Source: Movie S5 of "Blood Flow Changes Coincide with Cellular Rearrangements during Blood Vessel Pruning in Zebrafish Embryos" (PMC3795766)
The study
The authors use time-lapse confocal imaging of living zebrafish embryos to study how a young network of blood vessels in the eye is remodelled, and whether blood flow plays a part.

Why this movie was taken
To follow blood flow in two eye vessels labelled in the frames, the Cranial Division of the Internal Carotid Artery (CrDI) and the Nasal Ciliary Artery (NCA). The embryo is Tg(kdrl:EGFP); Tg(gata1a:DsRed), with no experimental manipulation described: green is endothelial cells, red is red blood cells. It is mounted in agarose under Tricaine anaesthesia. Single panel; probably a lateral view, anterior left, dorsal up, as in the figure. Nearby vessels may have been cropped away. Stacks about every 15 min; the printed clock runs from 0 to 13 h 45 min, probably starting near 34 hours post fertilization. Scale bar 20 µm.

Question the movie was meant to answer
Where are red blood cells seen in the CrDI and NCA over time, and do the vessels' shape and connections change?

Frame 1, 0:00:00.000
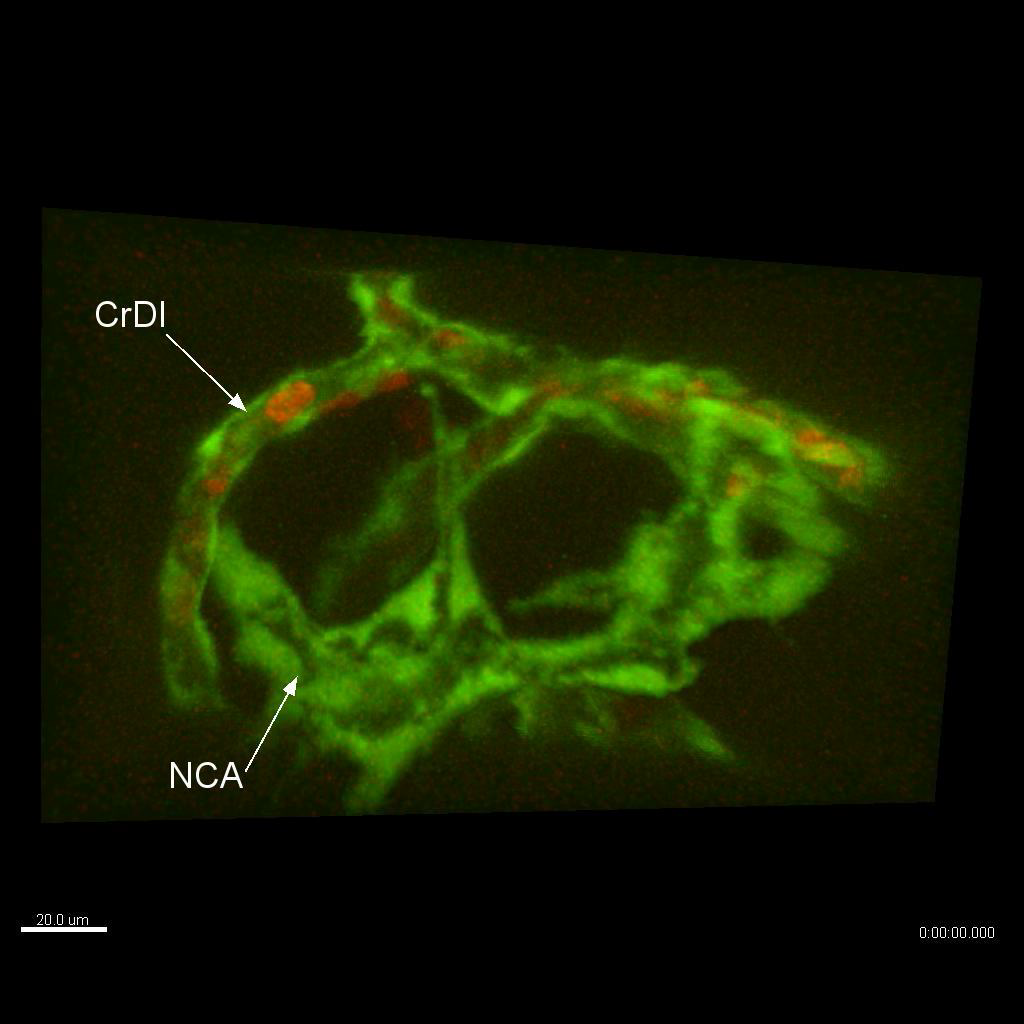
Two cell types make up this system: endothelial cells, marked by kdrl:EGFP, which line the young eye vessels, and red blood cells, marked by gata1a:DsRed, which show which tubes are open to circulation. In vertebrate embryos generally, such vessels first form a redundant plexus. Endothelial cells then open lumens, and they can sense the shear stress of flow; well-perfused branches tend to persist, while poorly perfused ones often narrow and regress as their cells migrate into neighbours. The movie can test whether the CrDI and NCA carry blood differently, and whether their connections change alongside.

At the start, the CrDI is already a lumenised tube holding several red cells. It runs ventrally past the NCA, and dorsally it joins vessels that also carry red cells, probably the primordial midbrain channel. The NCA's anterior end only touches the CrDI's side, with no open passage visible. The NCA and the ventral plexus show almost no DsRed and look largely like solid cords or sheets. In other zebrafish, what appears to be the same vessel grows from dorsal veins to join the CrDI at about 31–33 hpf, and then brings blood onto the eye (PMC4406013). A central strand rises from the plexus and ends in a fine, knobbed process just short of the dorsal vessels: a sprout, or a link being lost.

Because red cells pass quickly and stacks come every 15 minutes, one frame cannot give flow direction or speed, nor exclude plasma flow or occasional cells in the NCA.

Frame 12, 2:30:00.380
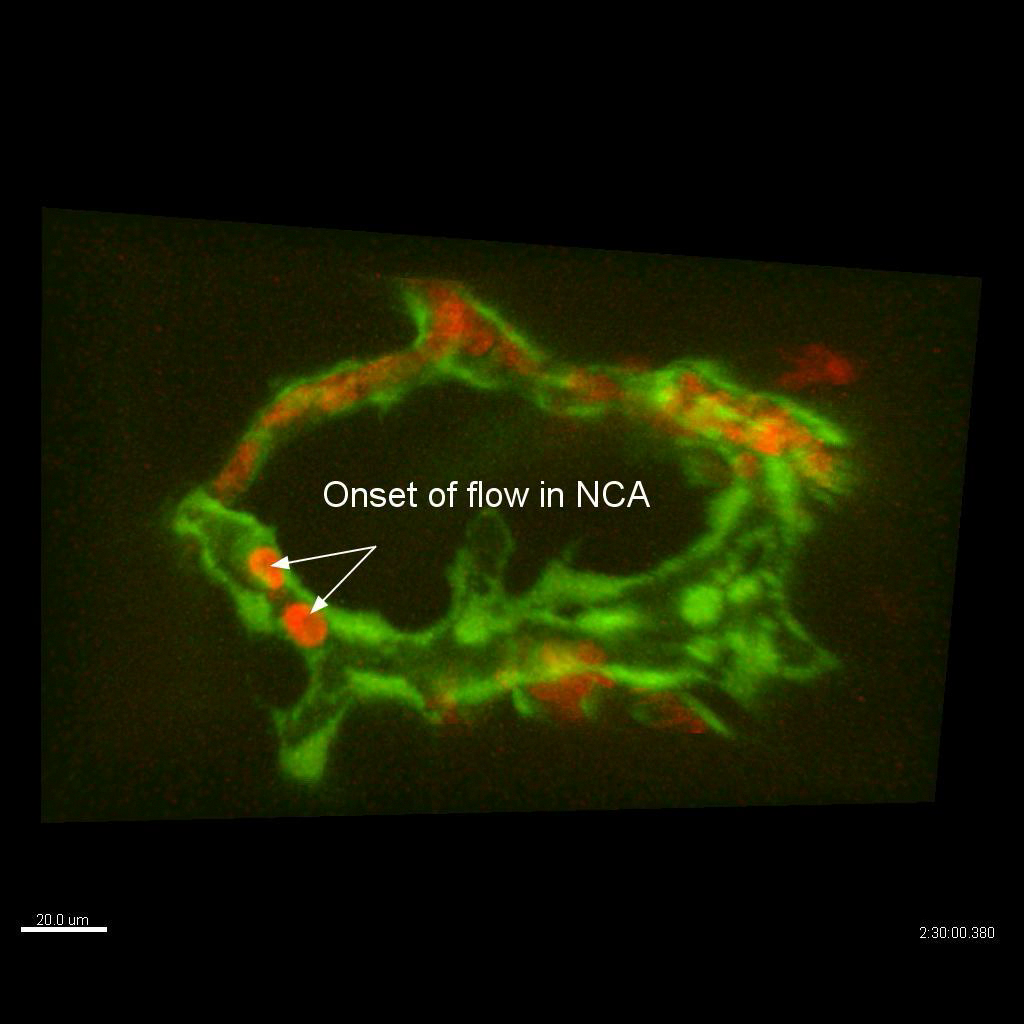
The NCA has joined the CrDI and has just become open to red blood cells. Its anterior end, at first only pressed against the CrDI's side, spreads across that vessel and puts out a short anterior spike by 1:00; from about 1:30 the CrDI's dorsal arm ends on it in a junction. The NCA's solid-looking cords meanwhile give way to paired walls around a darker interior. Two round red cells now sit just beyond the junction, where none were seen before, so lumen and connection probably came first.

The CrDI's ventral arm fades between 0:15 and 1:15 along with a deeper vessel behind the central strand, so both probably slipped below the imaged depth. That arm is the known arterial feed, and the likely source of the two cells, though direction is unresolved. Traffic in the CrDI's dorsal arm is intermittent: almost empty at 1:45, it is full again by 2:15. DsRed beneath the mid-NCA from 1:15 lies mostly outside its walls.

The central strand loses its fine dorsal filament by 1:15, becomes a blunt, thin-walled tube and shortens ventrally; it may be a failed sprout or a lost link. A small ventral loop also closes. These losses begin before red cells appear in the NCA, so that entry cannot have triggered them.

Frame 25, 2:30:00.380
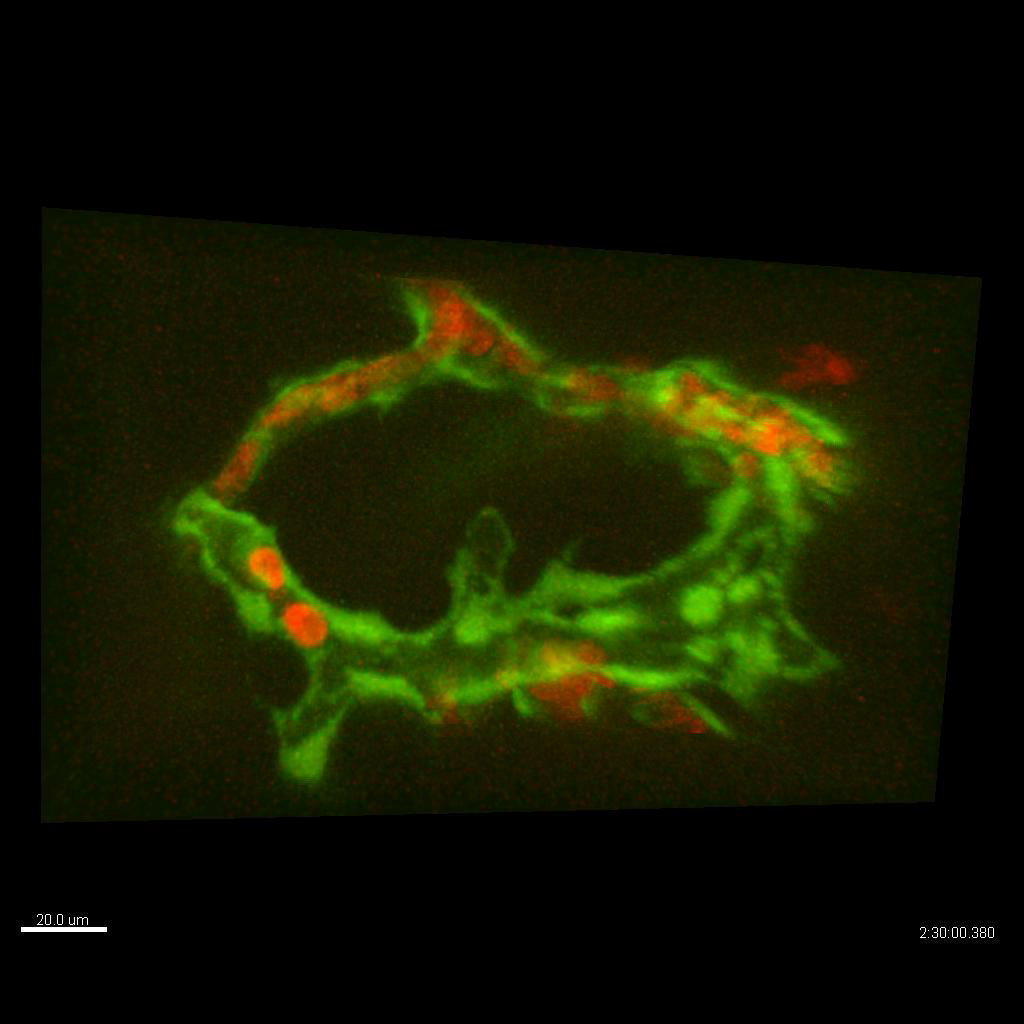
The vessels and blood cells have not changed, because this is the same 2 h 30 min stack with the authors' "Onset of flow in NCA" label removed. The two red cells sitting in the same place are therefore not evidence that they have stalled. Their round, sharp outlines do still suggest that they moved little while this stack was scanned, whereas the crowded DsRed signal in the CrDI fits busier traffic. The authors read this as the start of flow; on its own, the stack shows that the NCA lumen now admits red cells, and later stacks must show whether passage is sustained.

The withdrawing central stub still has a thin-walled, rounded tip around a darker interior. It may be a leftover pocket of lumen closed off from the dorsal vessel, and no red cells are visible inside it.

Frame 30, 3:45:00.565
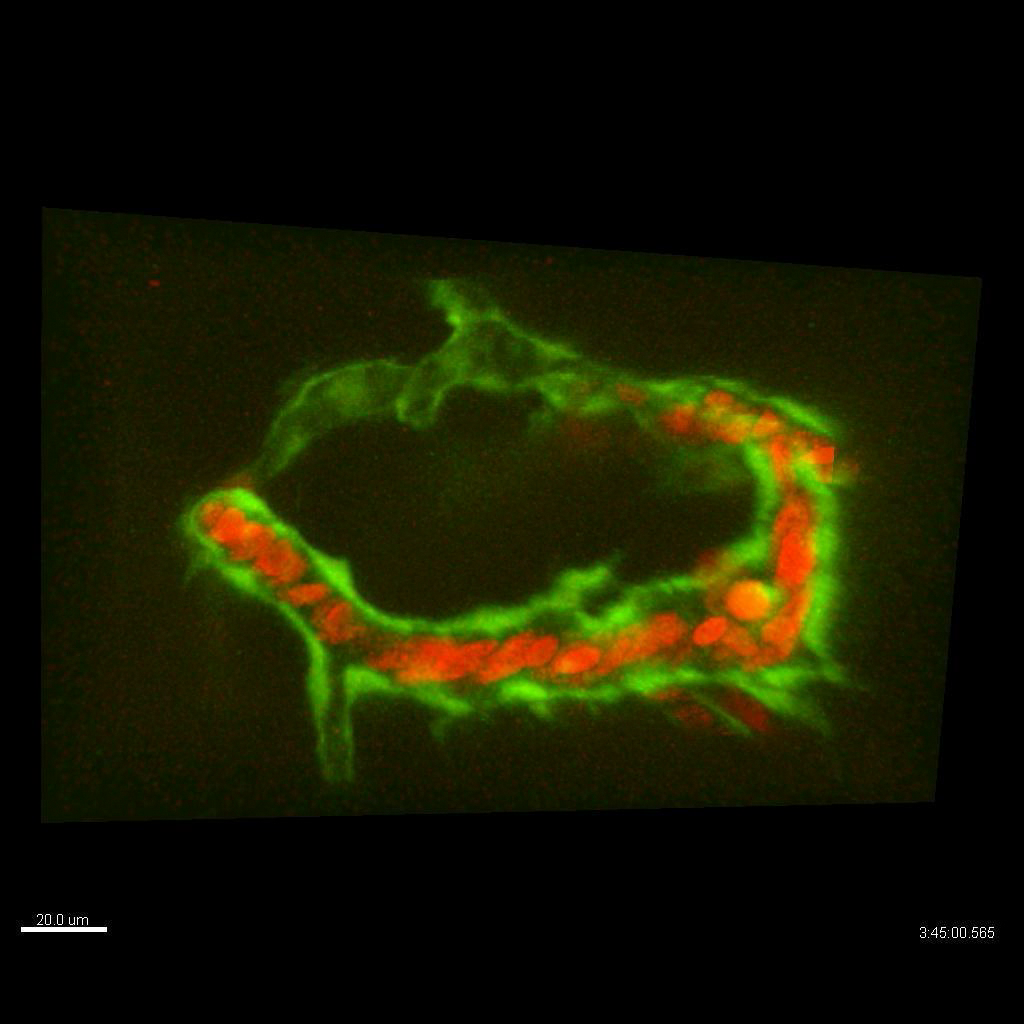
The NCA has become a continuous red-cell-carrying route, while the CrDI's dorsal arm is losing traffic. At 2:45 a red cell fills the NCA's anterior tip, others lie along its length, and more occupy the posterior limb that links it to the dorsal vessels; by 3:00 the limb is nearly full. In other zebrafish, blood enters this system through the nasal vessel from the CrDI and drains by the dorsal one (PMC4406013), so the limb is probably the way out, although these stacks cannot show direction.

At the posterior corner, red cells pass on both sides of an endothelial island, so two parallel lumens serve it; by 3:45 the outer one is wide and a large round DsRed-bearing cell lies on the inner side. The central stub flattens into the NCA wall by about 3:15.

The CrDI's dorsal arm still carries cells at 3:15, but by 3:45 its DsRed area is about a fifth of that at 2:45. It also emptied briefly at 1:45, so one empty stack may be a lull. Its walls still enclose a space, narrow at the NCA junction, so cell traffic falls before the tube disappears. The NCA probably offers a lower-resistance path between the same feed and the dorsal vessels, taking flow from the CrDI's dorsal arm; plasma could still pass there. The anterior ventral branch now has paired walls, but no visible red cells.

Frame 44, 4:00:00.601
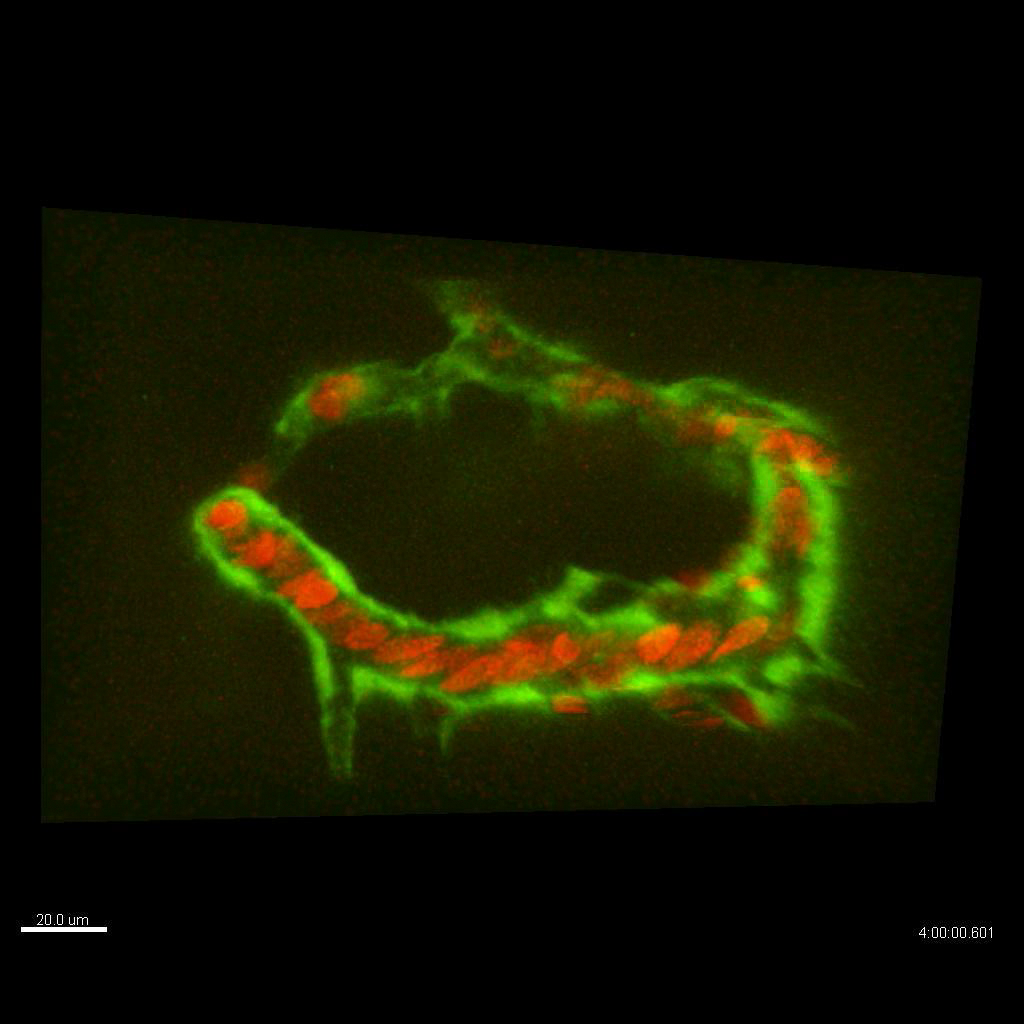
The CrDI's dorsal arm is weakly and intermittently perfused, not yet closed: after looking almost empty at 3:45, it again holds a small cluster of red cells, with fainter ones in the dorsal vessels behind it and more DsRed in the narrow neck at the NCA junction. The empty stack was therefore a lull in traffic. The authors likewise label the CrDI flow as getting weaker at 3:45. The cluster fills much of a lumen that tapers toward the NCA junction, so cells may be squeezing through or lodging there; one stack cannot tell.

The NCA stays packed with elongated, mostly obliquely packed cells between well-separated walls, as expected of the main route. At a branch point, red cells enter the faster-flowing daughter disproportionately, so a modest loss of CrDI flow could cut its cell traffic sharply.

At the posterior corner, the large round cell on the inner side has gone, leaving only a small DsRed remnant beside thick endothelium. The inner channel carries few cells at this moment, but a single stack cannot show whether it is closing or between cells.

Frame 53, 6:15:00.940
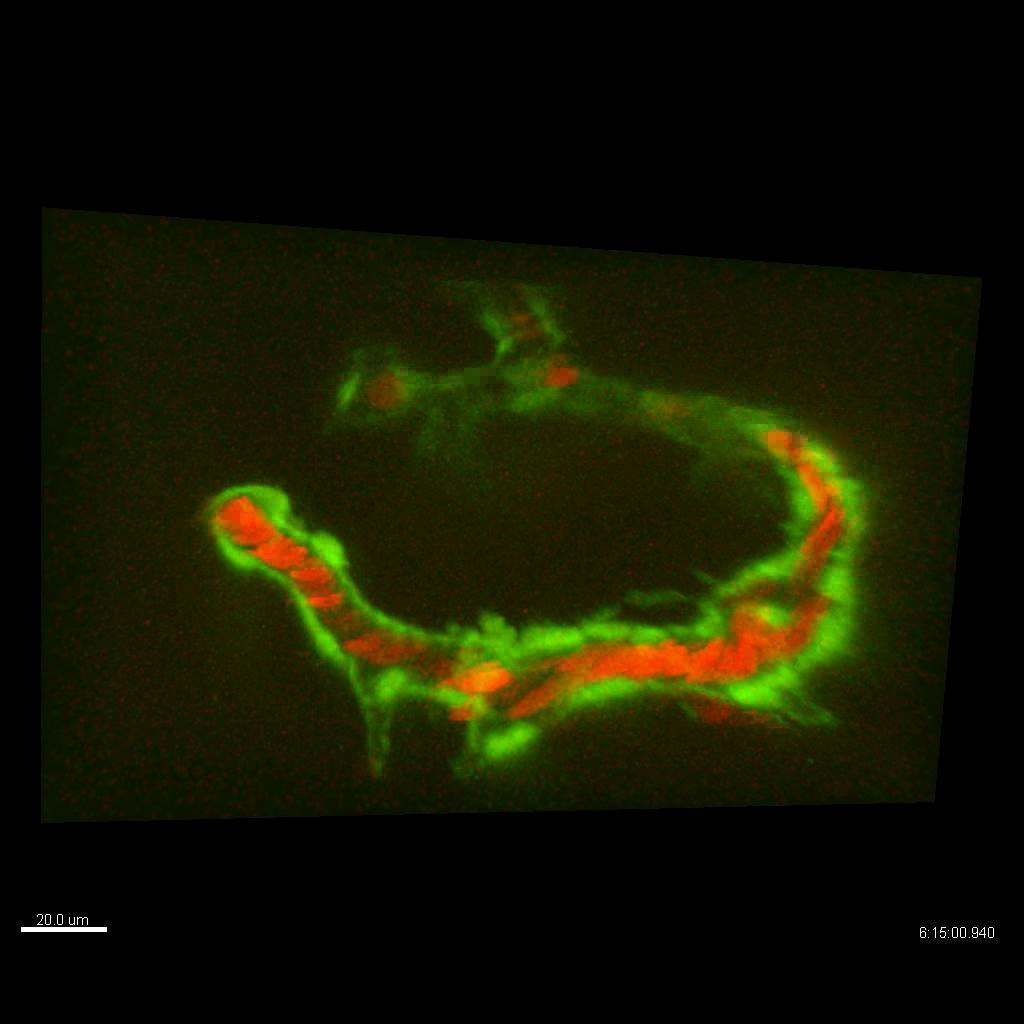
The CrDI's dorsal arm has lost its visible connection to the NCA, after its traffic weakened. Red cells still filled the arm at 4:15, and at 4:30 a thin DsRed streak still spanned its narrow neck. By 4:45 the arm was empty and tapered to a fine tail; by 5:00 a gap of about 10 µm separated it from the NCA, growing to about 18 µm by 6:15 as the stump withdrew. A red cell near the dorsal vessels at 5:45 and one 15 µm nearer the tip at 6:00 suggest that blood now enters the stump from its dorsal side into a dead end.

The NCA's anterior end stays packed with red cells, so it must connect out of the imaged depth, probably to the ventral CrDI, its known feed. In the zebrafish eye and trunk, such a fusion splits the older vessel into two segments with different flow, one of which regresses (PMC4401649). The order here fits low flow favouring regression, but does not prove it.

At the NCA's posterior corner, red cells again pass on both sides of the endothelial island. Ventrally, a former spike has become a wider, paired-walled branch with red cells at its mouth, while its anterior neighbour narrows and shows none. At 6:15 the NCA's dorsal wall bears a cluster of bright endothelial blebs.

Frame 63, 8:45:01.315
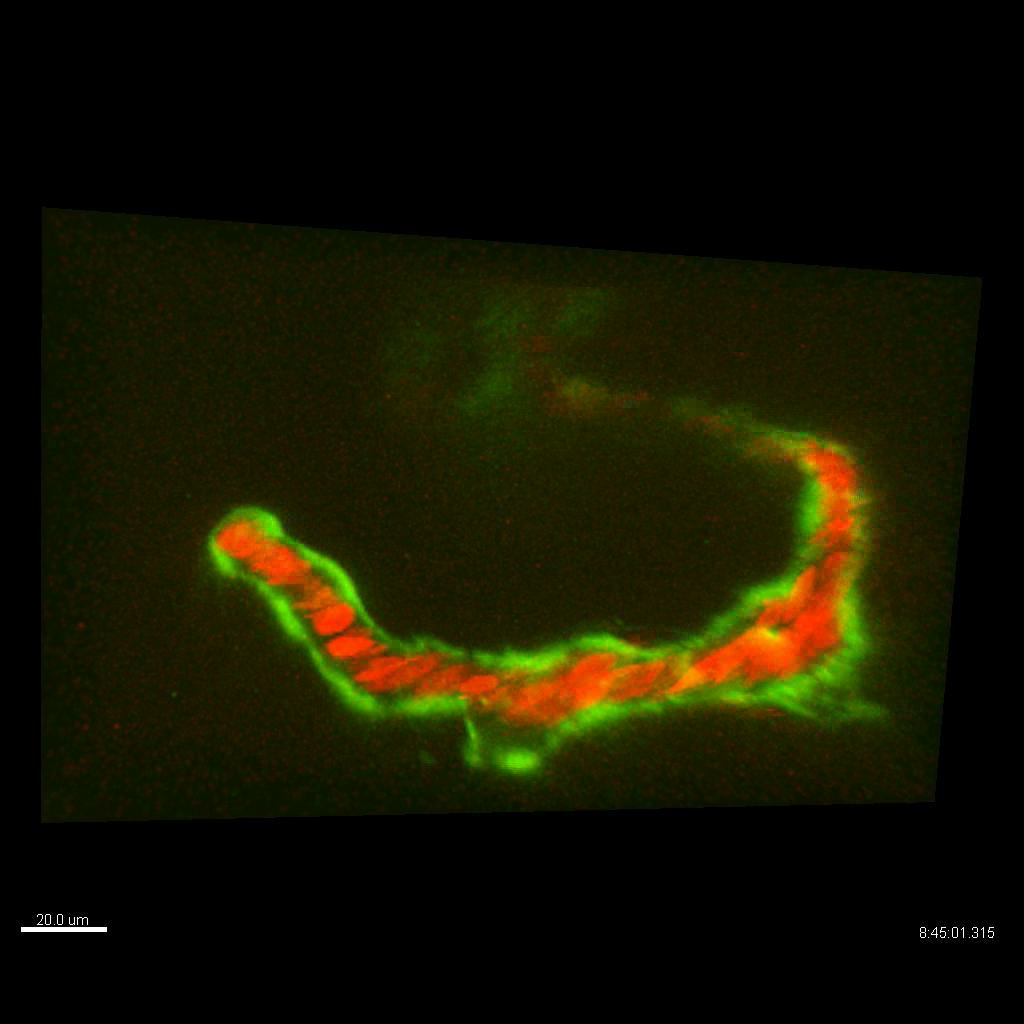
The NCA is consolidating into a smoother main channel by pruning side branches. The anterior ventral branch, already narrow and without visible red cells, shortens from about 7:00 and is absorbed into the wall by about 8:30; its endothelial cells probably move into the NCA. The thin dorsal loop also disappears. The blebs on the dorsal wall break up by 6:30 around a DsRed-bearing body; at 6:45 a rounded body carries both EGFP and DsRed, and it is gone by 7:00, leaving small EGFP specks. This looks like endothelial debris taken up by a wandering phagocyte, though neither cell death nor identity is labelled.

At the posterior corner, red cells encircle the endothelial island at 7:30, then pass mainly as one broad stream by 8:00, but at 8:45 they partly divide around it again, so any merging is incomplete. The mid-ventral branch persists, with red cells only at its mouth.

Red cells rearrange between NCA stacks, consistent with continuing passage. In the CrDI stump, by contrast, a DsRed spot stays within about 5 µm at the tip in every stack from 6:00 to 8:15, probably one trapped red cell in stagnant blood. The stump does not reconnect; it dims with the neighbouring dorsal vessels while the NCA's EGFP holds, so depth contributes and further regression cannot be judged.

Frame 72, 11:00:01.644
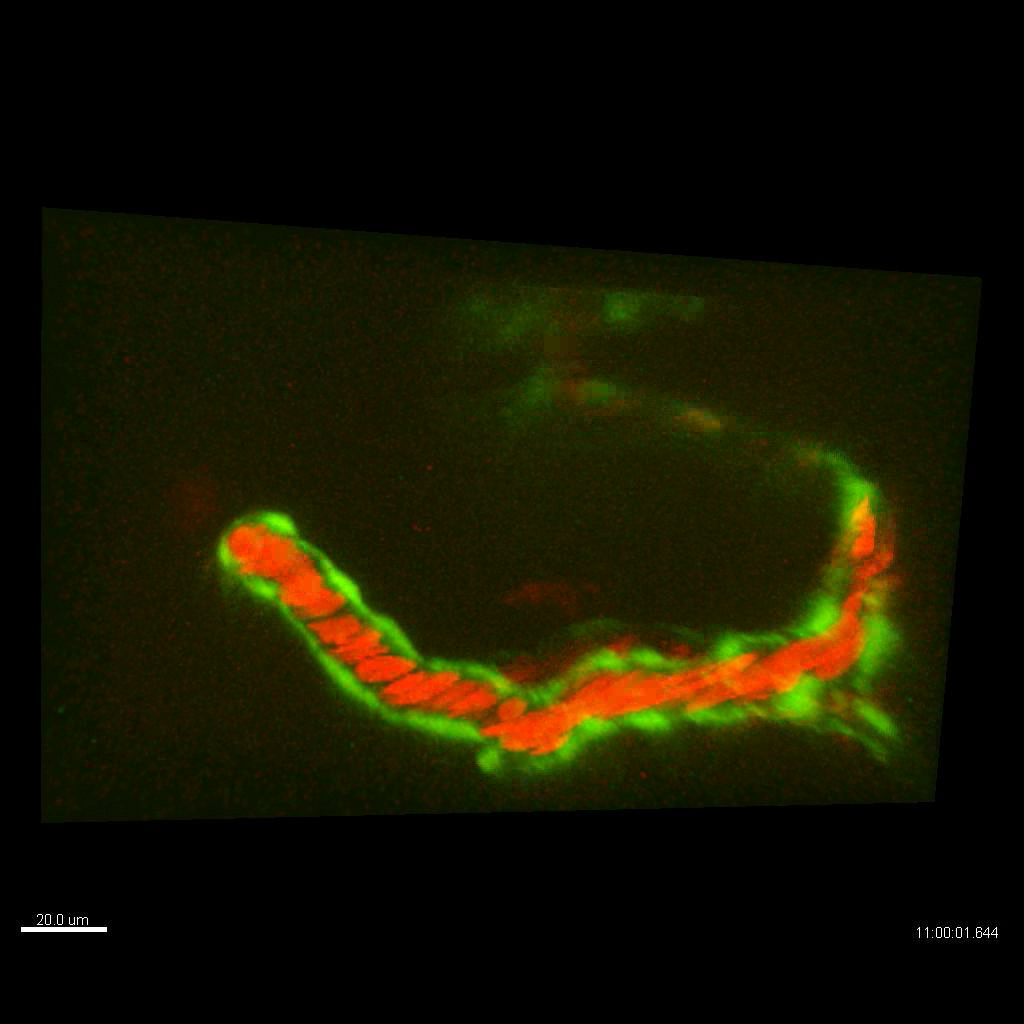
The NCA nearly completes the pruning of its mid-ventral branch and now runs as one main red-cell channel. The branch had shortened to a shallow pocket by 9:15, then a stub by 9:45, and is only a small endothelial knob at 11:00. Red cells never got visibly past its mouth, so it was probably a low-flow dead end whose endothelial cells were drawn into the parent wall.

At the posterior corner, red cells still bulge to the inner side at 9:00 and 9:15 but form one stream from 9:30, supporting fusion of the parallel lumens. Collateral fusion of this kind, like splitting in reverse, is known in another zebrafish plexus (PMC4401649). The posterior limb only appears to narrow: from about 10:00 its outer side is cut off by the edge of the imaged volume. A posterior-ventral branch persists, with only faint DsRed.

The CrDI shows no reconnection, while the dorsal vessels still carry occasional red cells. Two kinds of DsRed lie outside the NCA. Irregular patches shift from stack to stack and may be macrophages or pigment cells. A faint strip beside the NCA's dorsal wall, bordered by dim endothelium, recurs from about 10:30 and is probably a deeper vessel carrying red cells.

